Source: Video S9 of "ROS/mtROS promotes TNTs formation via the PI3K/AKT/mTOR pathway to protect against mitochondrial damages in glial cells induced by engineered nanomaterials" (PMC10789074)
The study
The authors expose glial cells in culture (mouse primary astrocytes and the human glioma line U251) to three engineered nanomaterials (cobalt nanoparticles, titanium dioxide nanoparticles and multi-walled carbon nanotubes). They study how the cells respond, including toxicity, oxidative stress and cell-to-cell connections.

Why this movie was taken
It accompanies flow cytometry and electron microscopy of how the nanomaterials interact with the cells. It shows U251 cells exposed to titanium dioxide nanoparticles (TiO2NPs), in one bright-field panel with no fluorescent marker. The study's working dose was 30 µg/mL in serum-free medium; the dose is not stated for this movie. Images come from an automated high-content screening system. The methods give one image every 15 min for 24 h, but the printed clock (HH:MM) runs from 00:00 to 48:15 over 146 frames, about 20 min per frame. Whether 00:00 is the moment of particle addition is not stated. Scale bar 25 µm.

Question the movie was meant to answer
Do the nanoparticles get into the cells, and if so, when and to what extent?

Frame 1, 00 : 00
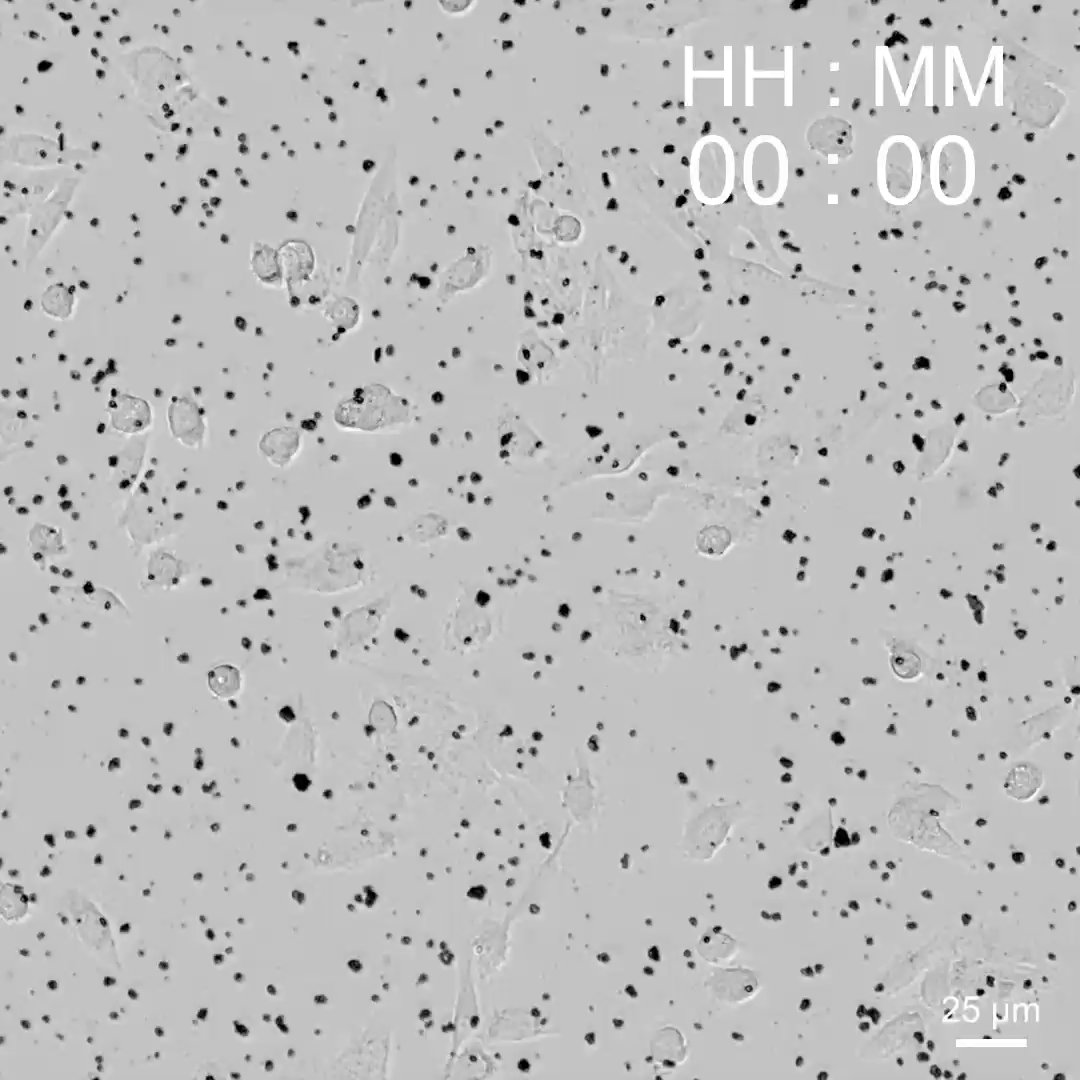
U251 cells, a human glioma line derived from astrocyte-like tumour, share the culture floor with titanium dioxide that has already clumped and settled. Single nanoparticles are far below the resolution of bright field, so each dark, light-blocking grain, roughly 2 to 5 µm across, must be an agglomerate of very many particles. Such cells normally crawl by pushing out actin-driven lamellipodia and pulling on adhesions. Clumps this large would probably need to be engulfed by phagocytosis or macropinocytosis, since clathrin-coated pits take in only objects of about 100 to 200 nm. The experiment asks whether these cells take up the load, when, and how much.

For now most of the material is outside the cells: agglomerates lie scattered fairly evenly over the bare substrate, with no cleared tracks around cells. The population is sparse and mixed. Some cells are thin, spread and spindle-shaped with long processes, while others are rounded and refractile, perhaps still attaching, preparing to divide, or stressed. A few cells already have grains at their edges or over their bodies, but a single projection cannot separate grains inside from grains stuck on or lying beneath. Stronger evidence would be grains that gather, travel with a moving cell, and leave the surrounding floor empty.

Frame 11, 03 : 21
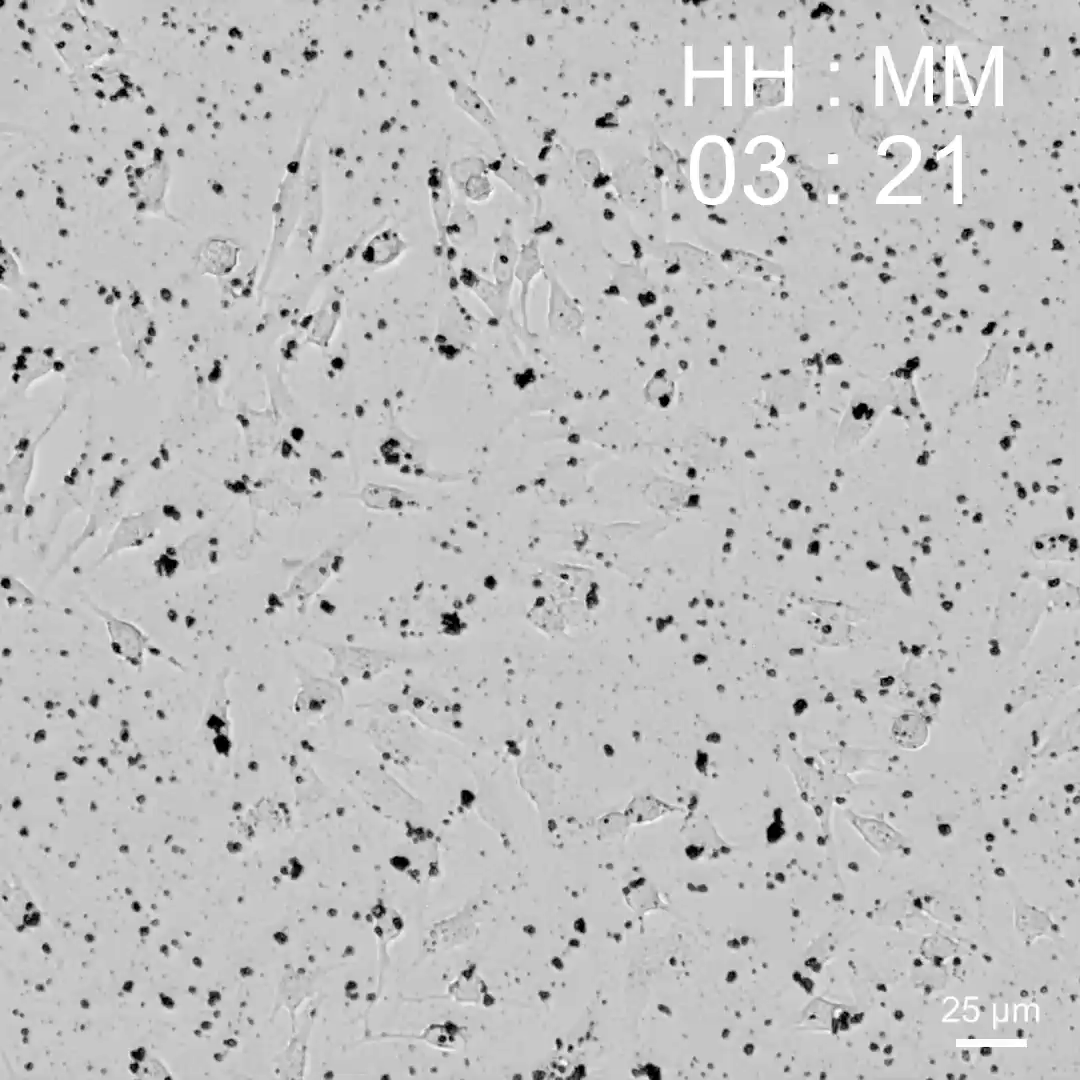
The U251 cells are settling down, spreading and starting to collect the titanium dioxide. Most of the rounded cells have flattened into polygonal or spindle shapes with thin processes, many of them by about 01:40. This suggests that most were still attaching or had rounded up temporarily, rather than dying.

As they spread and crawl, cells touch more agglomerates and gather them. From about 01:40, separate grains merge into compact clumps against cell bodies. One cell low on the left began with a large clump on either side, roughly 23 µm apart, and has drawn them to within about 9 µm. That directed approach fits adhesion followed by pulling through actin and myosin. It shows capture, but does not prove the clumps are inside.

Fine specks have multiplied on the floor, probably because smaller agglomerates are still sedimenting, so the dose reaching the cells is probably still rising. Most grains remain free, with no broad clearing yet.

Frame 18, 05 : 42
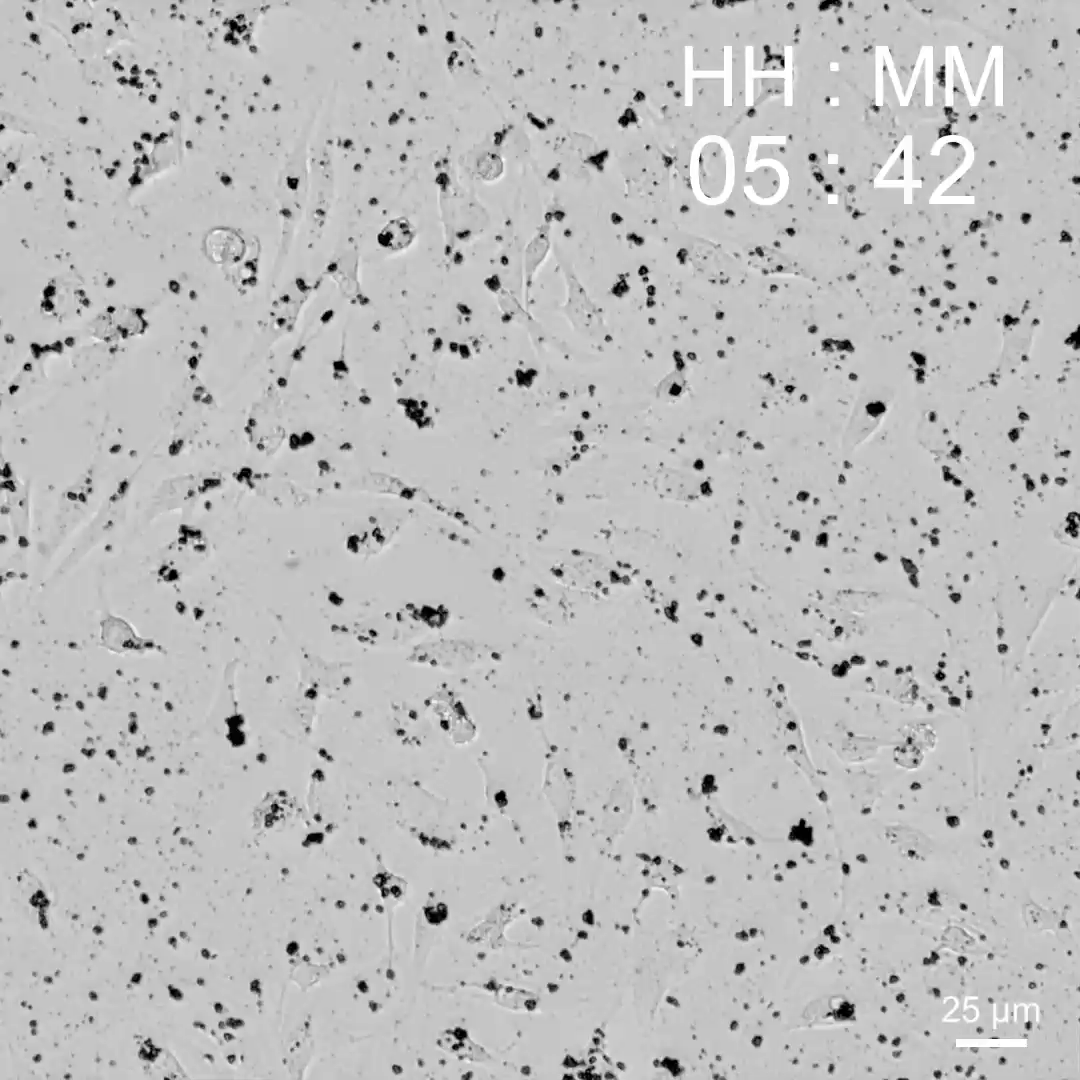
The U251 cells are now sweeping the substrate as they crawl, taking settled titanium dioxide with them. Left of centre, one cell has moved about 25 µm in 2 h 20 min while grains at its two ends came together and travelled along. The floor behind it was already sparse and holds about as many grains as before, so no real clearing is visible yet. Elsewhere grains line cell margins and processes in chains, so adhesion followed by actomyosin pulling probably still supplies most of the gathering. Co-travel shows firm attachment, and some engulfment is possible, but grains inside cannot be told from grains on the surface.

Some of the rounding now looks mitotic. Two grain-bearing cells in the left half become spheres at about 04:21–05:02 with grains around their rims, then constrict into two blebbed lobes by 05:22–05:42. A lightly loaded sphere in the lower right does the same by 05:42. A sphere, a waist and brief blebbing fit cytokinesis better than death, though no pair has separated yet. Most cells remain spread and motile, so there is no widespread acute toxicity.

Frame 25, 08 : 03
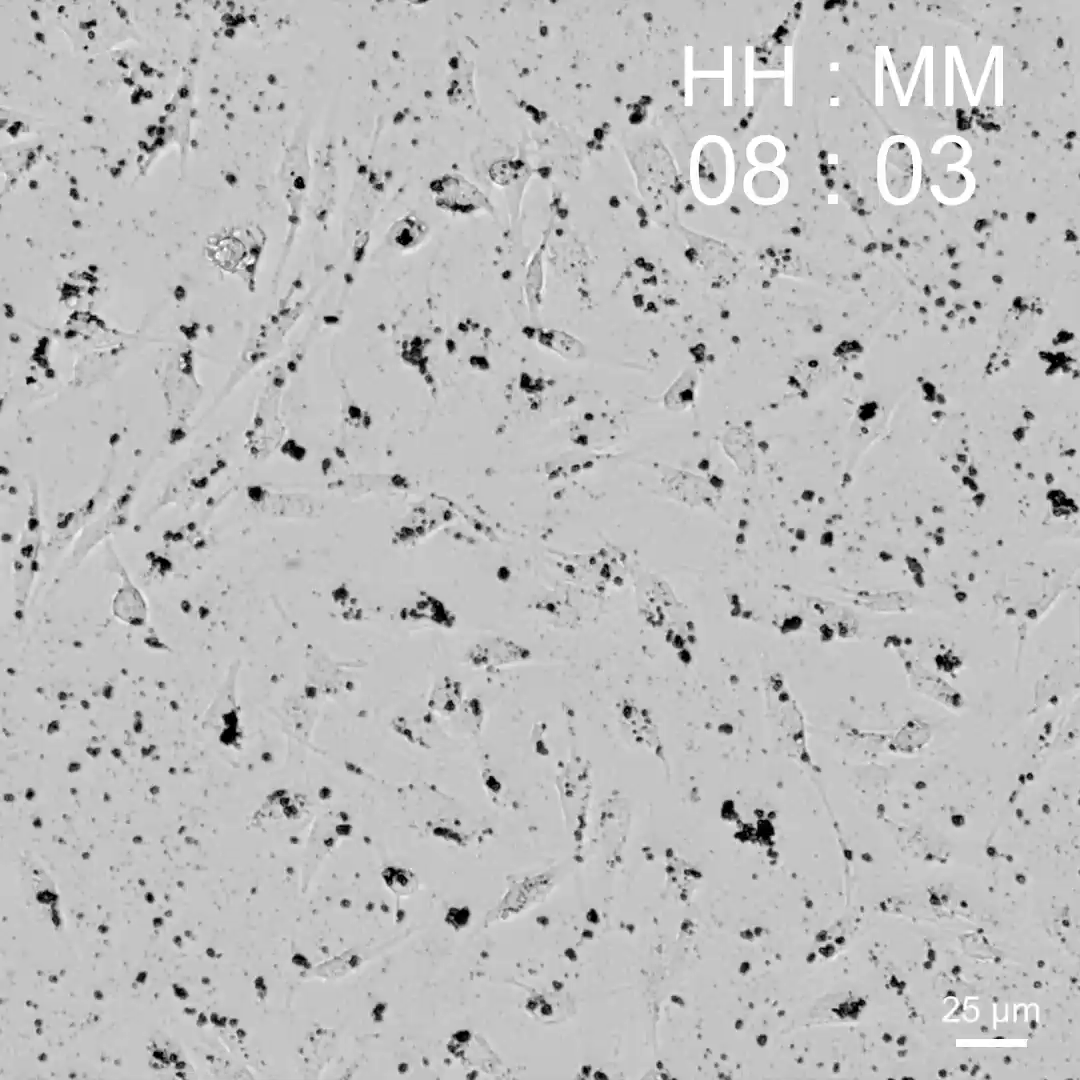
The U251 cells keep concentrating titanium dioxide, and many now carry grains across the cell body as well as along the edges. In the lower right, two clumps about 33 µm apart close steadily until they join as one mass, as expected if a cell holds both and contracts between them. Several central cells have grains grouped over their bodies. Engulfment probably contributes by now, but grains lying on the upper surface would look the same. Free grains remain plentiful in the lower left, so collection is far from complete.

The cells that constricted meet different ends. Left of and below the centre, one passes through a single oval at about 06:22, then shows two bodies by 07:42: one holds most grains, the other is paler with one clump and a thin process. Its division probably completed, sharing the load unequally. The upper-left pair becomes one grain-ringed body by 07:02 and flattens, and the lower-right pair is one outline by 06:42, so regressed furrows or overlapping daughters are possible. Nearby in the upper left, a round cell with few grains, which never spread from the start, blebs from about 07:42 and is studded by 08:03. This resembles early apoptosis, but cannot be tied to the particles.

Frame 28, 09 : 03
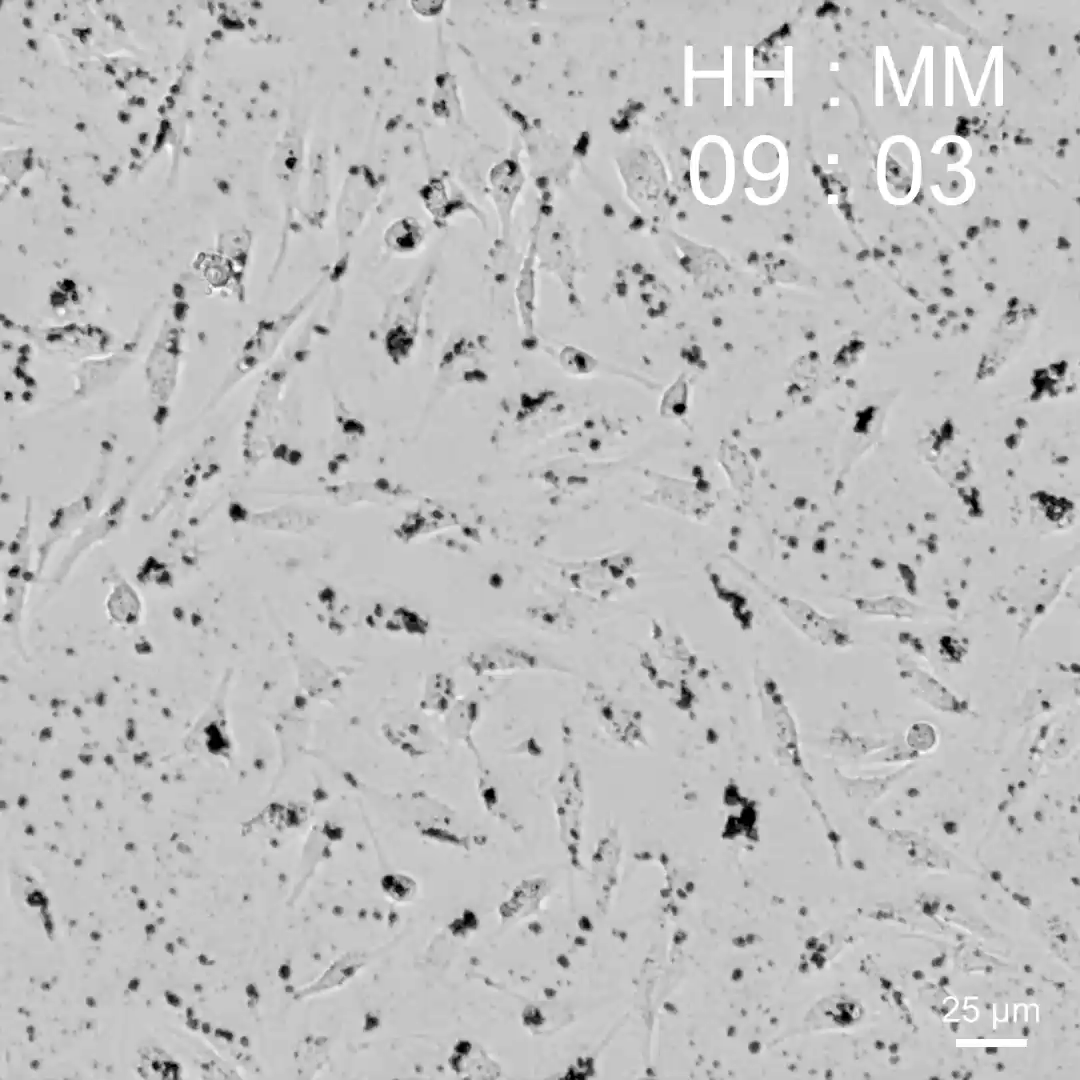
The U251 cells keep pulling captured titanium dioxide into tighter packages. Right of centre, separate clumps come together within about 20 min, and by 09:03 they form one elongated mass beside a spread cell. In the upper left half, a loose cluster compacts at one end of a tapering cell. Contraction against shared adhesions could do this, as could transport of engulfed grains along microtubules toward the nucleus. More cells now hold grains within their body outline, including two rounded ones, which fits uptake but still does not exclude grains on top. Cell edges are partly clearer because focus has shifted, so the apparent spreading is not all real.

The blebbing cell has shrunk into a small knot of vesicles with no recovery, which strengthens the case for death, probably apoptosis. In the lower right, the lightly loaded cell that constricted about three hours ago rounds again from 08:43. A second mitosis so soon is unlikely, so weak spreading or stress fits better, and the focus shift makes its rim look sharper. Most neighbours stay spread, and many free grains remain.

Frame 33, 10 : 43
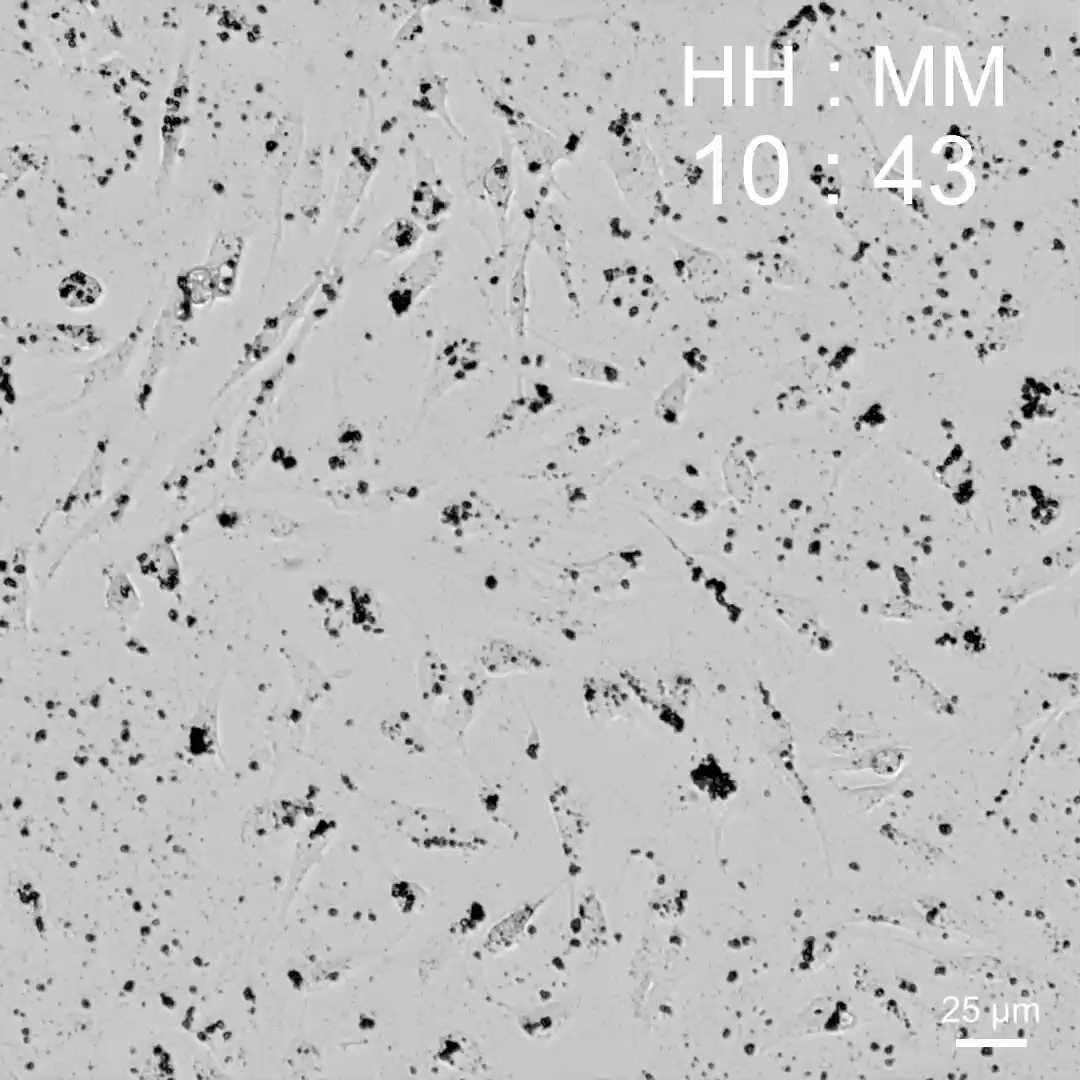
The U251 cells keep hauling titanium dioxide together, but the packages prove flexible. The largest mass, right of centre, rounds up and travels roughly 15 µm, so a cell is dragging it as one load. Left of centre, two clumps roughly halve their separation, while two loaded cells nearer the middle come together and their grains form one band. In contrast, the elongated mass described earlier strings out again from 10:23 as its cell extends a long process. Its grains were probably held by a contracting cell rather than permanently fused.

The bright sphere in the lower right loses its hard rim by 09:23 but stays compact and loosely rounded to 10:43 with grains over it, so it has neither died nor detached, and has not spread well. In the upper left, a loaded cell rounds up by 10:43 with grains inside its circular outline. Keeping them through rounding would fit internalization, but surface-bound grains could look the same. The bleb remnant persists, now against a grain-bearing neighbour. The extra fine specks appear with sharper focus and need not be new arrivals.

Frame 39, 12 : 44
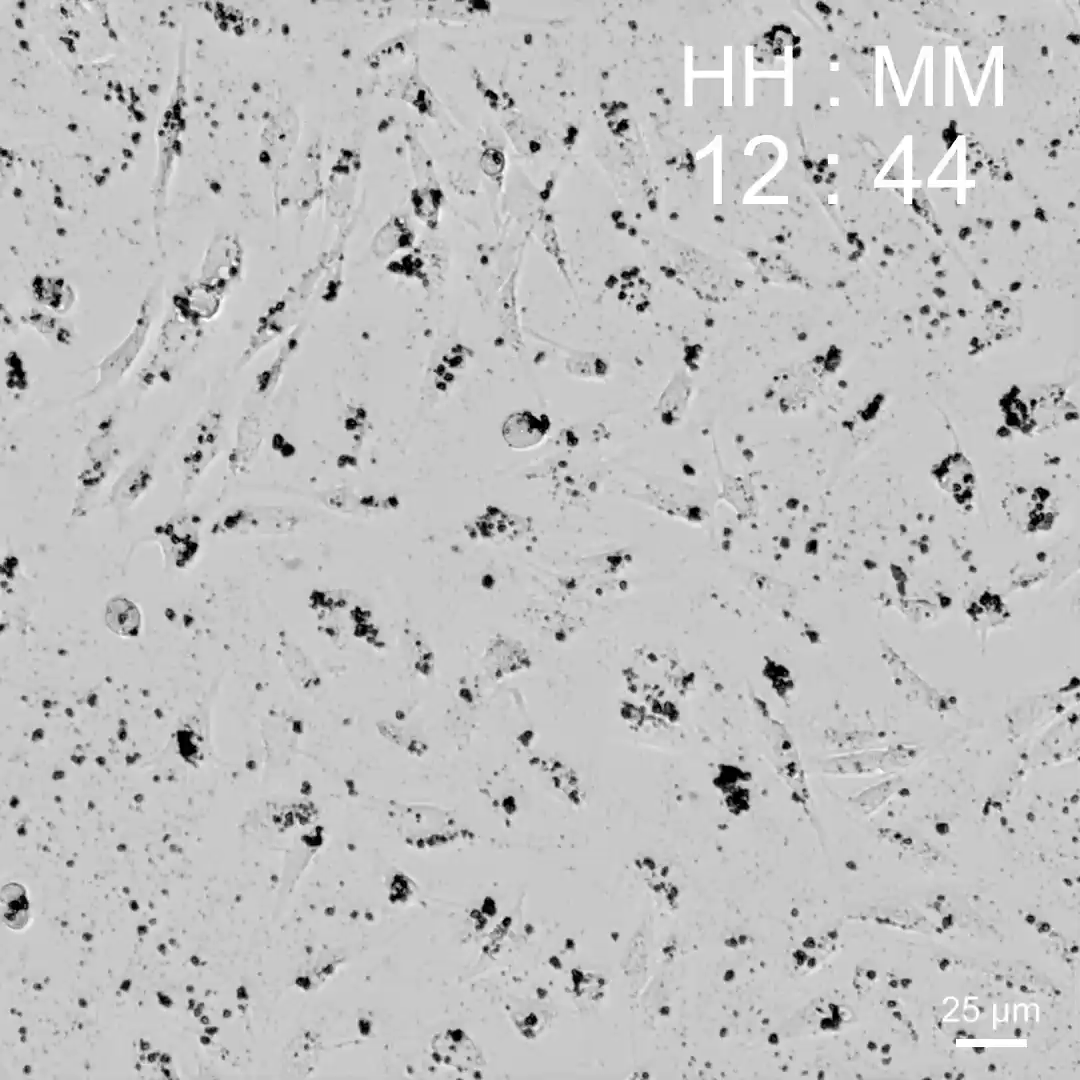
The U251 cells are now carrying captured titanium dioxide as mobile cargo. The strung-out mass right of centre contracts into a compact clump by 11:24, then travels about 30 µm between 11:44 and 12:44. At roughly 0.5 µm/min that fits a crawling cell hauling its load, and the direction is too persistent for drift. Nearby, the two cells' shared band opens into a broad cluster, probably as they spread. At the right, a string of grains draws into one oval cell body, as expected if engulfed material moves toward the nucleus, though grains on top could look alike.

Several cells round up. A central one, round from about 12:04, keeps a large clump at its rim, mostly beyond its outline, so much of that load is probably still outside. Another at the lower left edge rounds by 12:04, and by 12:44 it has a shallow waist with its grains bunched beside it, which suggests early cytokinesis. The upper-left cell has now been round for about 2 h and shows a pale lobe beside its grains, but two daughters are not clear. No blebbing is evident, so mitosis is more likely than death. Free grains persist at the lower left.

